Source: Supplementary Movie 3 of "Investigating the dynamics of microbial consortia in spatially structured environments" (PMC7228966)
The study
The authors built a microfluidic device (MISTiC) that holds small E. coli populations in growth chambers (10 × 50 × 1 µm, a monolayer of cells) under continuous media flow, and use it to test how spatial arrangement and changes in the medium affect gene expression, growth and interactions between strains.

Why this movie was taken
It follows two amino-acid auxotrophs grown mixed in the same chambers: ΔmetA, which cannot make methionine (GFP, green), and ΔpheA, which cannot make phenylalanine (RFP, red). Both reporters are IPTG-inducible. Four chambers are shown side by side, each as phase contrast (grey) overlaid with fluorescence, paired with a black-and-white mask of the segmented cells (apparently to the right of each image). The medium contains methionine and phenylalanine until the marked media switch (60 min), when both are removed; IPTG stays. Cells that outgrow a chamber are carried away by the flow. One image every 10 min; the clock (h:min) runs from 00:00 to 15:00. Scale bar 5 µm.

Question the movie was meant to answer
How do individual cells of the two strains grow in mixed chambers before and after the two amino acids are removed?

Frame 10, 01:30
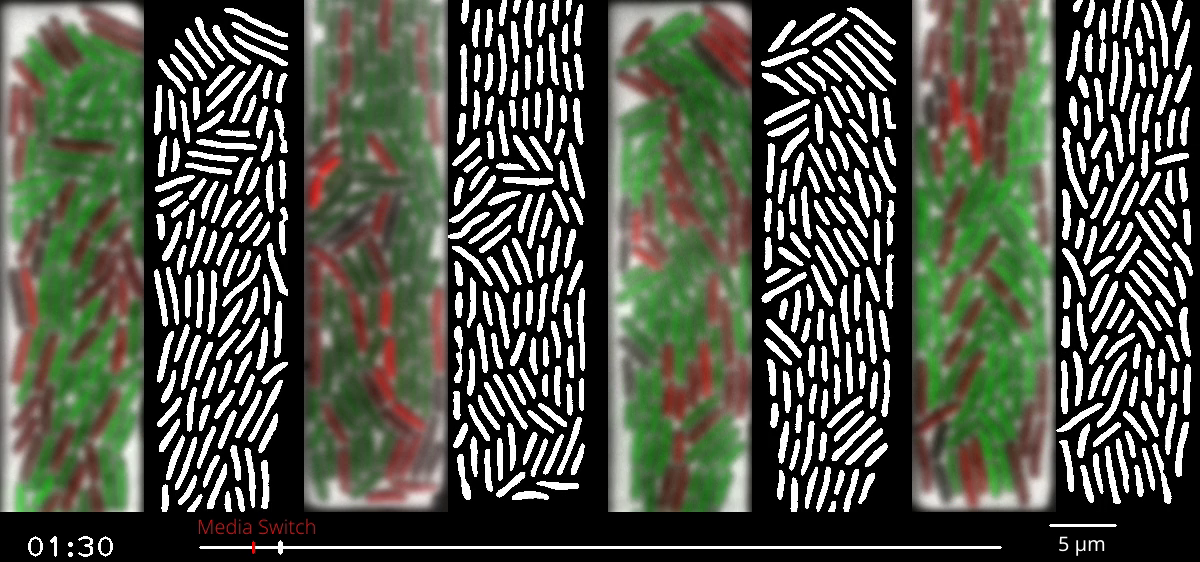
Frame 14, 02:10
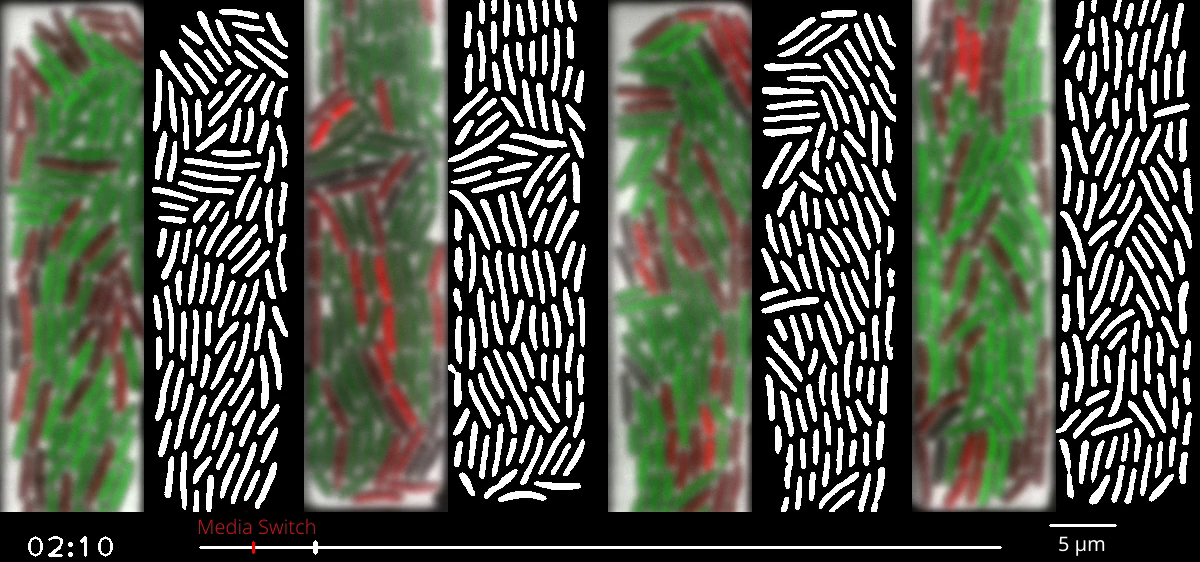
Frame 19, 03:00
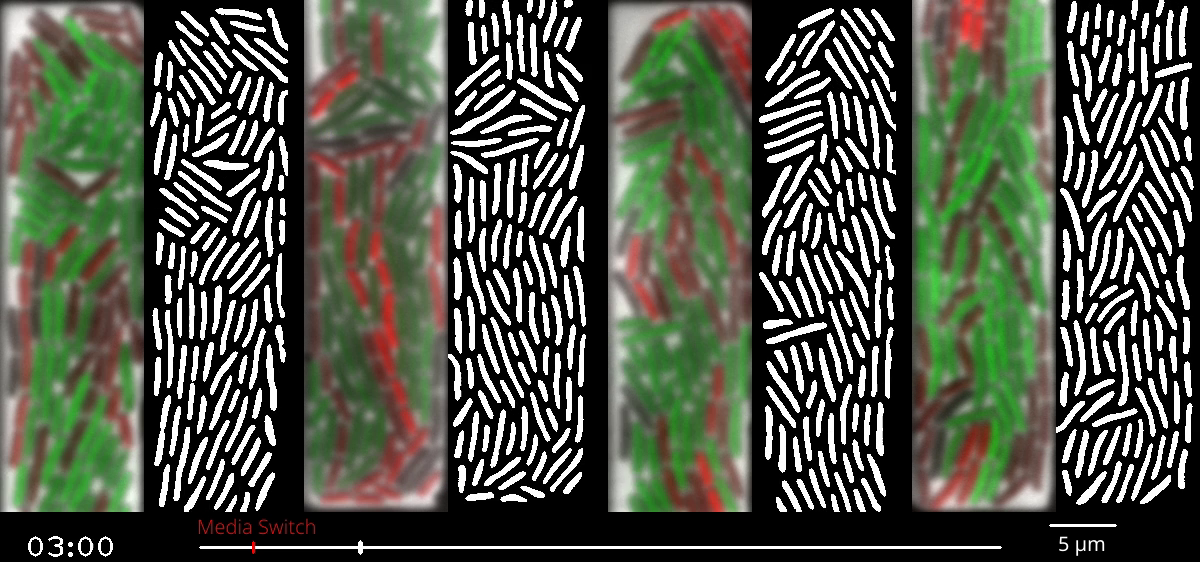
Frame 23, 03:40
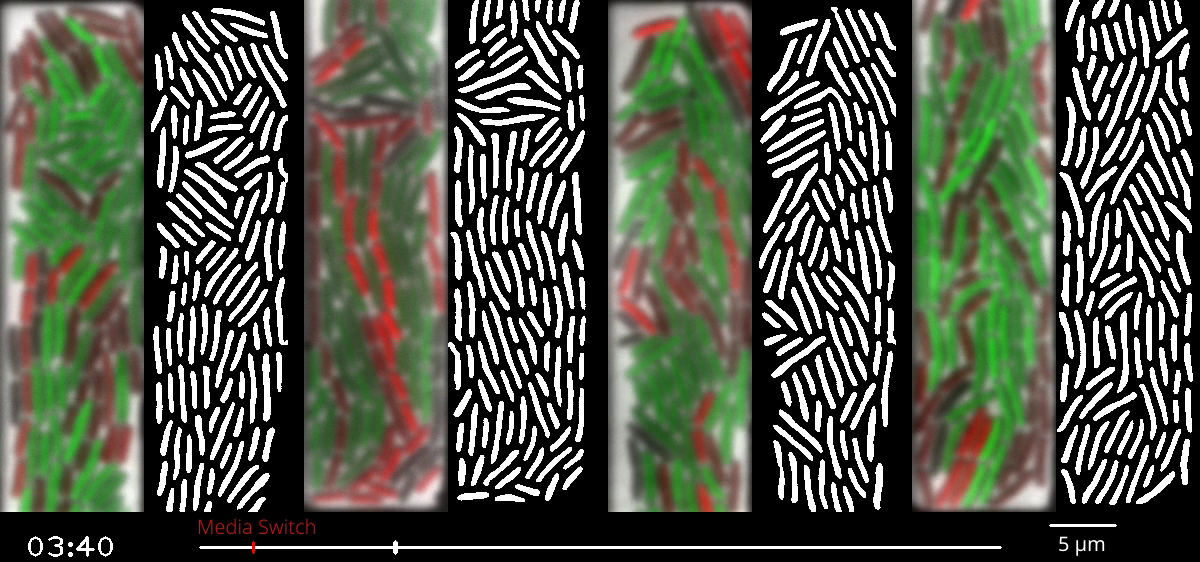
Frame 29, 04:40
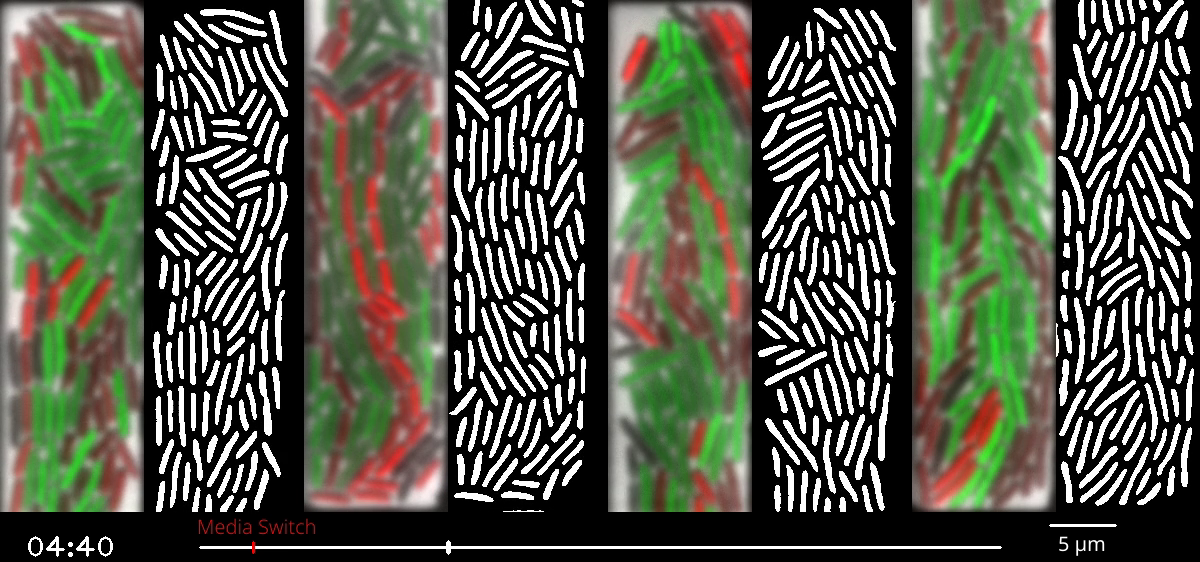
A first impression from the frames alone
One-sided survival: ΔpheA keeps growing for hours without phenylalanine while ΔmetA arrests beside it. Frames/notes: both strains elongate equally when fed. After the switch ΔmetA falls to near zero by about 05:30, while ΔpheA holds near 0.1 per hour until about 08:00 and then fades. The change occurs in all four chambers, and ΔpheA multiplies even at closed ends, so it is not washout. Inference: simple reciprocal cross-feeding does not explain this. Either exchange is strongly lopsided (arrested ΔmetA releases phenylalanine, ΔpheA releases too little methionine) or ΔpheA feeds itself. A plateau lasting hours suggests a continuing source rather than a pool emptied once.

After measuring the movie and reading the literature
One starved strain keeps growing beside its partner
When two bacterial strains that each lack one amino acid are starved together, the strain lacking phenylalanine keeps growing slowly for many hours while the strain lacking methionine nearly stops; the movie shows this clearly, but the source paper already plots it with the single-strain controls and explains it.

Two E. coli strains share a chamber; one cannot make methionine (ΔmetA, green), the other cannot make phenylalanine (ΔpheA, red). After both amino acids are removed at 60 min, does only one keep growing? The movie can show who grows, but not why: it holds no single-strain control and no chemistry.

Seen. I aligned each image with its mask, assigned strain by colour, which is cleanly bimodal, and measured elongation of linked cells. Fed cells elongate almost alike, 0.81 per hour for ΔmetA and 0.89 for ΔpheA, though few tracks support equality. After the switch ΔpheA is faster in 40 of 40 chamber-by-time bins: 0.124 against 0.030 at 4.5-6 h, 0.095 against 0.007 at 7-8 h. In frames 43-57, 154 of 181 ΔpheA tracks but 12 of 155 ΔmetA tracks exceed 0.04 per hour. Two details of the first reading change: the ΔpheA plateau is a slow decline, and ΔmetA tapers over about five hours, with 53 of 174 tracks still growing at 4.5-7 h.

Cause, from the paper. Fig 5d already plots this result with monoculture controls, and the review file states it in words. ΔpheA alone fades faster than ΔpheA with its partner, so self-feeding is not sufficient; it still outlasts ΔmetA alone, so the strains also differ intrinsically, as the authors' model assumes. Supply is lopsided: ΔpheA grows faster nearer ΔmetA (Supp Fig 12), and starved ΔmetA releases phenylalanine while starved ΔpheA releases no detectable methionine (Fig 5g). ΔmetA gains too, so the mixed pair is an unequal mutualism. The first reader's either/or is answered by both.

Against, or open. Within these four chambers ΔpheA growth showed no link to neighbouring ΔmetA cells; an injected effect of 0.04 per hour per unit neighbour fraction was recovered in 166 and 195 of 200 runs, one of 0.02 in fewer than half. That fits a chamber-wide pool, but fits self-feeding equally well. What feeds basal ΔpheA growth is unknown; a leaky chemical route is recalled only, and I found no paper on it. The other two movies hold no auxotrophs.

Nearest work. The source paper itself; beyond it, an isoleucine/leucine pair in which a starved partner oversupplies (PMC3040204). Nothing in the finding is left as new. The observation is real and already published, so it scores low.

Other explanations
1. ΔpheA feeds itself only (residual synthesis, protein turnover, pools). For: ΔpheA alone outlasts ΔmetA alone (Fig 5d); the authors' model assumes a larger basal rate for ΔpheA; no local neighbour effect here. Against: mixed rate far exceeds monoculture at 400 min, and Fig 5c. As sole cause about 8%; as a contributor about 80%. Non-enzymatic prephenate to phenylpyruvate is recalled from memory, untested; no direct paper found.
2. Left-over amino acid in device or cells. For: shared early decline. Against: continuous flow, ΔpheA still 0.076/h at 8-9.5 h, monocultures decay faster after a comparable switch. About 5%.
3. Phenylalanine from lysed ΔmetA cells rather than live release. Not tested here; a sub-form of the best explanation, about 10-15% as main route.
4. Washout, display or segmentation artefact. Against: per-cell elongation, phase-based masks shared by both strains, 40 of 40 bins. Under 2%.
5. Reporter burden. Against: near-equal growth when fed with IPTG (few tracks) and population doubling times of 80 and 86 min fed (Supp Fig 11). About 3%.

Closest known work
Nearest: PMC7228966 (source, opened): same experiment, same result, with controls. Left as new in the finding: nothing.
PMC3040204 (opened): E. coli Ile-/Leu- pair; one strain grows first, fed by a starved partner that oversupplies in coculture. Same: unequal supply by a starved donor. Differs: amino acids, batch culture, both later grow.
PMC9066302 (opened): Keio auxotroph co-cultures including ΔpheA with ΔleuB, stringent-response model. Differs: no ΔmetA-ΔpheA single-cell switch in the passages read.
PMC12422018 (opened): proline/tryptophan auxotrophs on surfaces, asymmetric (75.8% ΔproC). Differs: strains, setting.
PMC3400592 (opened): ΔpheA needed phenylalanine in an end-point assay; one tabulated data set flags weak growth. Differs: no time course after a switch.
PMC11815887 (search result only, not opened): lysine/arginine auxotrophs at 2:1.

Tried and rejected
Neighbour dependence of ΔpheA growth: null at 35 and 80 px, null within chamber with injected-effect control. Nearest-neighbour similarity of ΔpheA growth: not significant (p=0.13, 0.07); of ΔmetA growth: significant (0.31, p<0.002; 0.19, p=0.014), not explained. Position along the chamber: none, in line with Supp Fig 13f's very weak correlations. Reporter brightness: bright ΔpheA slower, bright ΔmetA faster; not pursued, as ΔmetA rates have near-zero split-half reliability (0.06, 0.07). Division counts: failed, the linker's gate excludes halvings. First registration script gave no output, rerun in a check.

